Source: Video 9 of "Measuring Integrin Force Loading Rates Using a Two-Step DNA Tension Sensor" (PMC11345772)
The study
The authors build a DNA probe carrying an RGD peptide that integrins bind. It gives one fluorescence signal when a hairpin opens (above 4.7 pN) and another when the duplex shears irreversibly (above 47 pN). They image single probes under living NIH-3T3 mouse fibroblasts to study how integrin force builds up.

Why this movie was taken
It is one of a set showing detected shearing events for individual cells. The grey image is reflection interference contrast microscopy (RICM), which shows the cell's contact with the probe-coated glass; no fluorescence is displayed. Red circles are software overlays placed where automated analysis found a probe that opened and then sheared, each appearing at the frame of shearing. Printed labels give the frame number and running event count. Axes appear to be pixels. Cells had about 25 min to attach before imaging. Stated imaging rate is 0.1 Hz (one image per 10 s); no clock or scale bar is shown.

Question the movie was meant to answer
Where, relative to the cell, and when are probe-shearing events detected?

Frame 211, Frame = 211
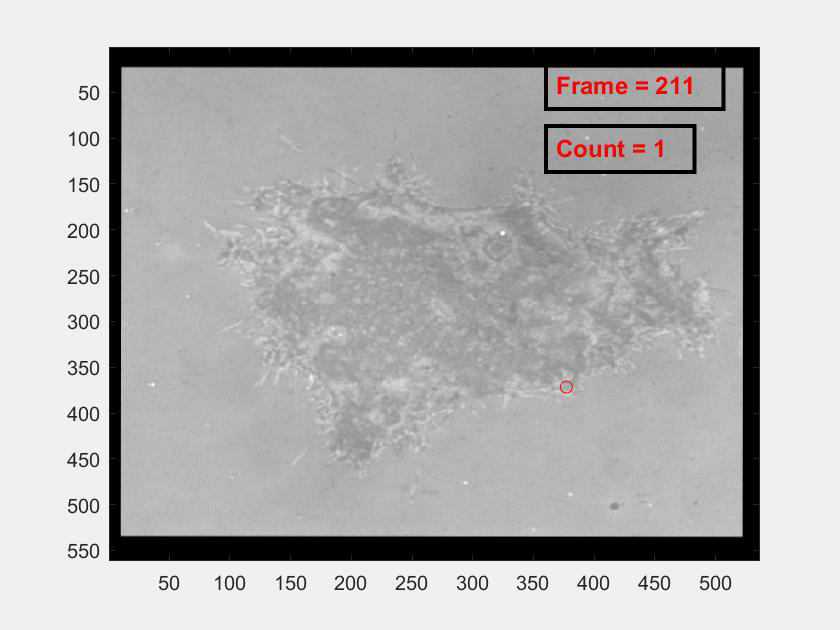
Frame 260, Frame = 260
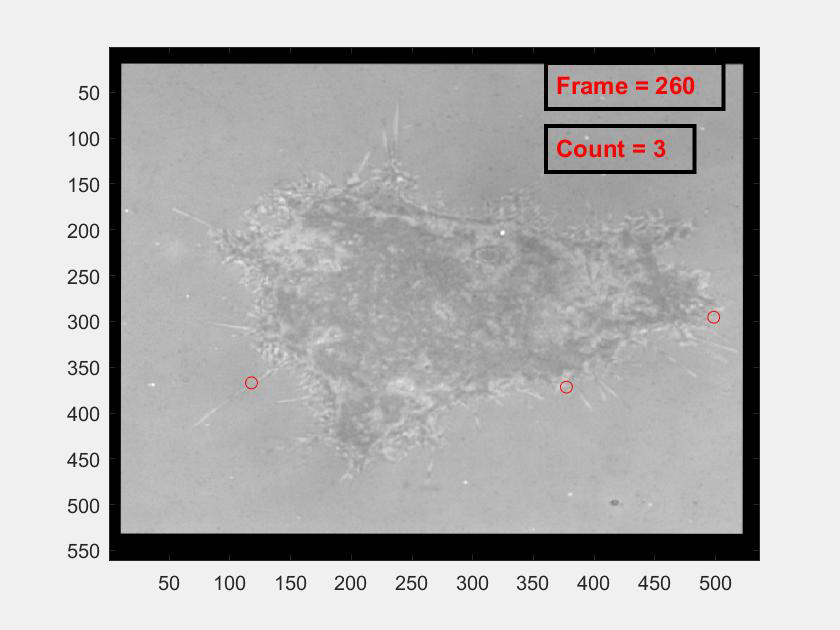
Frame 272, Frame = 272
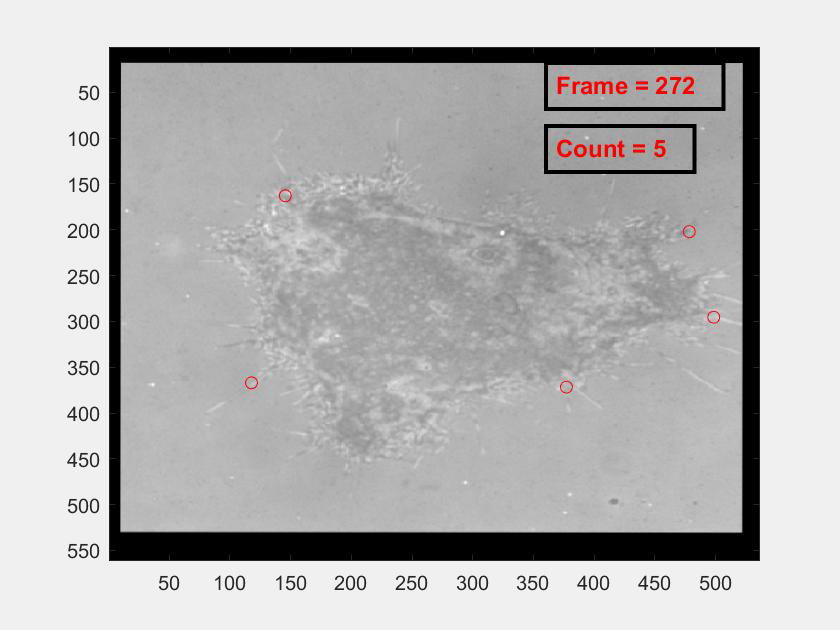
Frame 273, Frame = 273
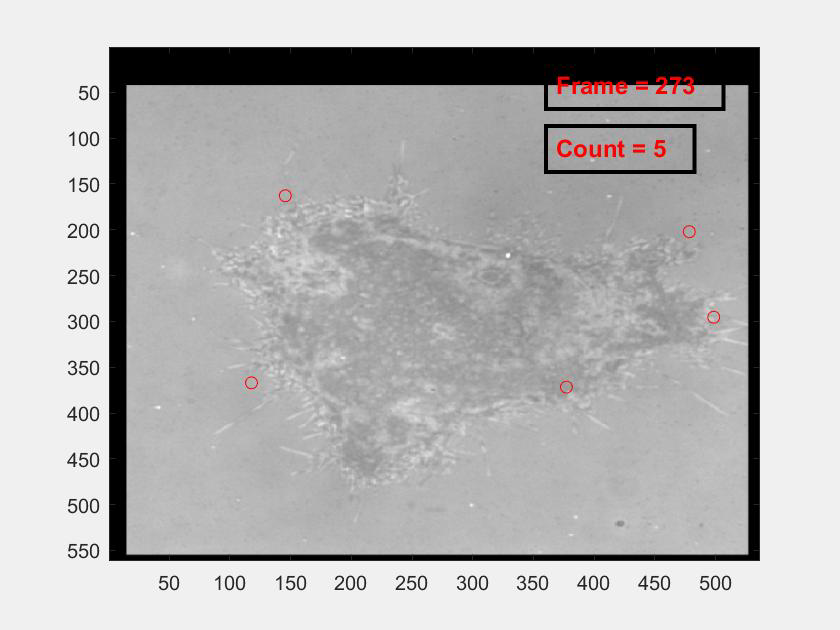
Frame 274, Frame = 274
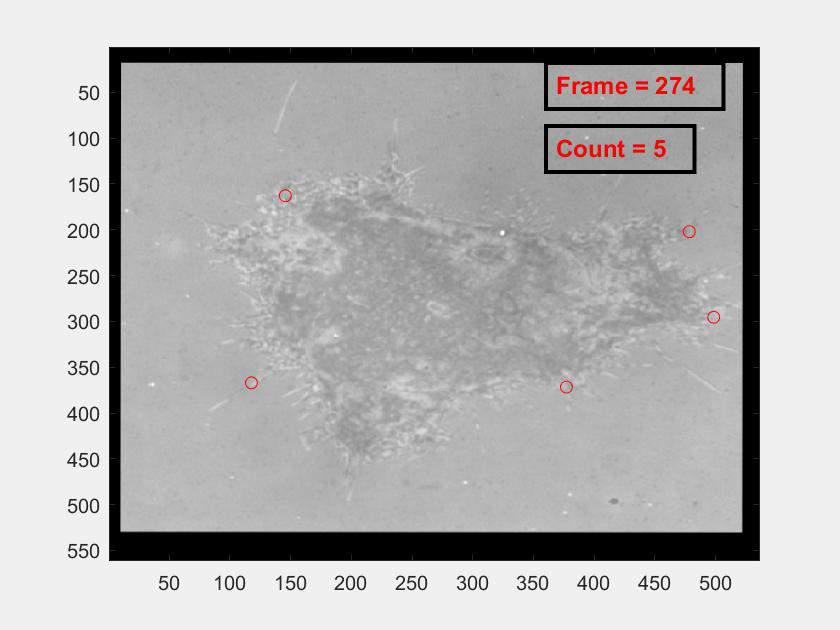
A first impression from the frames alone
Shear scored on a filopodium-like process outside the footprint. Frames show: a thin process grows past the site about two minutes before the shear at frame 250 and still crosses it afterwards. Established knowledge cited in the notes: whole filopodia pulled only 3-5 pN on beads in HeLa cells (PMC6689027), though larger traction is described (PMC8960877), so a nominal 47 pN rupture on one would be notable. Inference: retrograde flow in the process loaded one integrin, or slow loading let the duplex shear at lower force.

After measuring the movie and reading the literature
Probe rupture scored on a filopodium-like process
In one fibroblast, one of five strong integrin-pull calls fell on a hair-thin process that had crossed that spot about two and a half minutes earlier; similar calls were found in two of four other cells, but the raw signal for this one is unpublished and a chance overlap or false call is not excluded.

First, what is missing. The fluorescence trace at this site is not published, so whether the probe really opened and sheared there cannot be checked. No pooled count of process versus bare-glass events over all 138 events could be made. The mechanism is untested.

What is seen: one of five shear calls in this cell falls outside the contact area, on a thin process. A stub touches the site by frames 222-230, a process runs through it by 234-236, and its tip goes about 4 um further by 246-249. The call comes at frame 250. The shaft passes within about 0.2 um of the circle centre and remains afterwards. Drift does not explain it.

Is that more than chance? One test found 16-17% of matched points covered; another, with a different mask, 4.6%. A single event cannot settle this.

Does it repeat? In two of four other cells. Cell 6 has one of three events on a long process. Cell 1 has four of 40 by eye, three of which have published traces (Fig 3e traces 2 and 9; Fig S24A). One of these, at frame 499, fails the line detector. Cell 3 has no clear case and one call on bare glass. Cell 5 showed none clearly among the 15 of 33 events viewed, and its mask test failed. One bare-glass call among 17 events in cells 7, 3 and 6 keeps false calling alive, as do messy accepted traces.

Timing is compatible: loading times in cell 7 are all at or below about 90 s, so opening would follow the arrival of the process. That is inference.

Is 47 pN on a filopodium surprising? Less than proposed. Bead studies give 3-5 pN (PMC6689027) but also 20-80 pN (PMC8960877), and integrins outside focal adhesions carry 43-54 pN (PMC5109487). The authors state that the shear threshold depends on loading rate. Retrograde flow and slow loading remain ideas only.

Conclusion: the observation is confirmed for one event. A real rupture on a filopodium-like shaft is the best reading (about 60%), a false call the main rival (about 25%). The source paper already displays such events without naming them. Useful next step: sort all 138 traces by process, lamella and bare glass.

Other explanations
(a) False call (bleaching, quencher loss, chance pairing of two channels within 2 px and 2 frames) that happens to lie under a process: about 25%. For: 1 of 17 events in cells 7, 3 and 6 is on glass with no visible process; SI reports about 20% false donor turn-on off cell. Against: shear calls need paired donor-off and FRET-on, and mostly hug the periphery. (b) Real rupture at the cell margin, displaced by RICM-to-fluorescence offset: about 8%. The SI aligns the two fluorescence cameras with beads; passages read do not mention RICM. (c) Real rupture by a structure not visible in RICM: about 7%. (d) Drift or a spliced frame: not supported, specks stable in the frames sampled near the event.

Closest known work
Nearest opened: PMC11345772 (source) already shows shear events on or near thin processes in cell 1, with traces, but calls them periphery. PMC5109487 (opened, passages): integrins outside focal adhesions carry 43-54 pN; passages read are not about filopodia. PMC8960877 (opened, passages): 20-80 pN maximal filopodial/tether traction on trapped beads in other cell types. PMC6689027 (opened, passages): 3-5 pN peaks for filopodia growing on trapped beads in HeLa-JW cells, as the first reader said; so bead forces differ between studies. PMC11950791 and PMC7763046 (opened, passages): reviews, no such result found. PMC8097079 (opened, searched): no mention of filopodia. PMC4167701 and PMC8456781 (abstract openings only, not opened): integrin adhesions on filopodia shafts and tips. Lead from memory only, not found by search: a 2022 paper on integrin tension in nodes along filopodia. LEFT AS NEW: only that the calls can be sorted by process, which the source does not do.

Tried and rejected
Drift. Single-frame ridge detector (missed the visible shaft). First mask. Cell 5 mask test (all 33 inside, uninformative). Overlap alone as proof (16-17% or 4.6% chance cover). The paradox with 3-5 pN: weakened, not removed, because reported bead forces range from 3-5 pN to 20-80 pN.

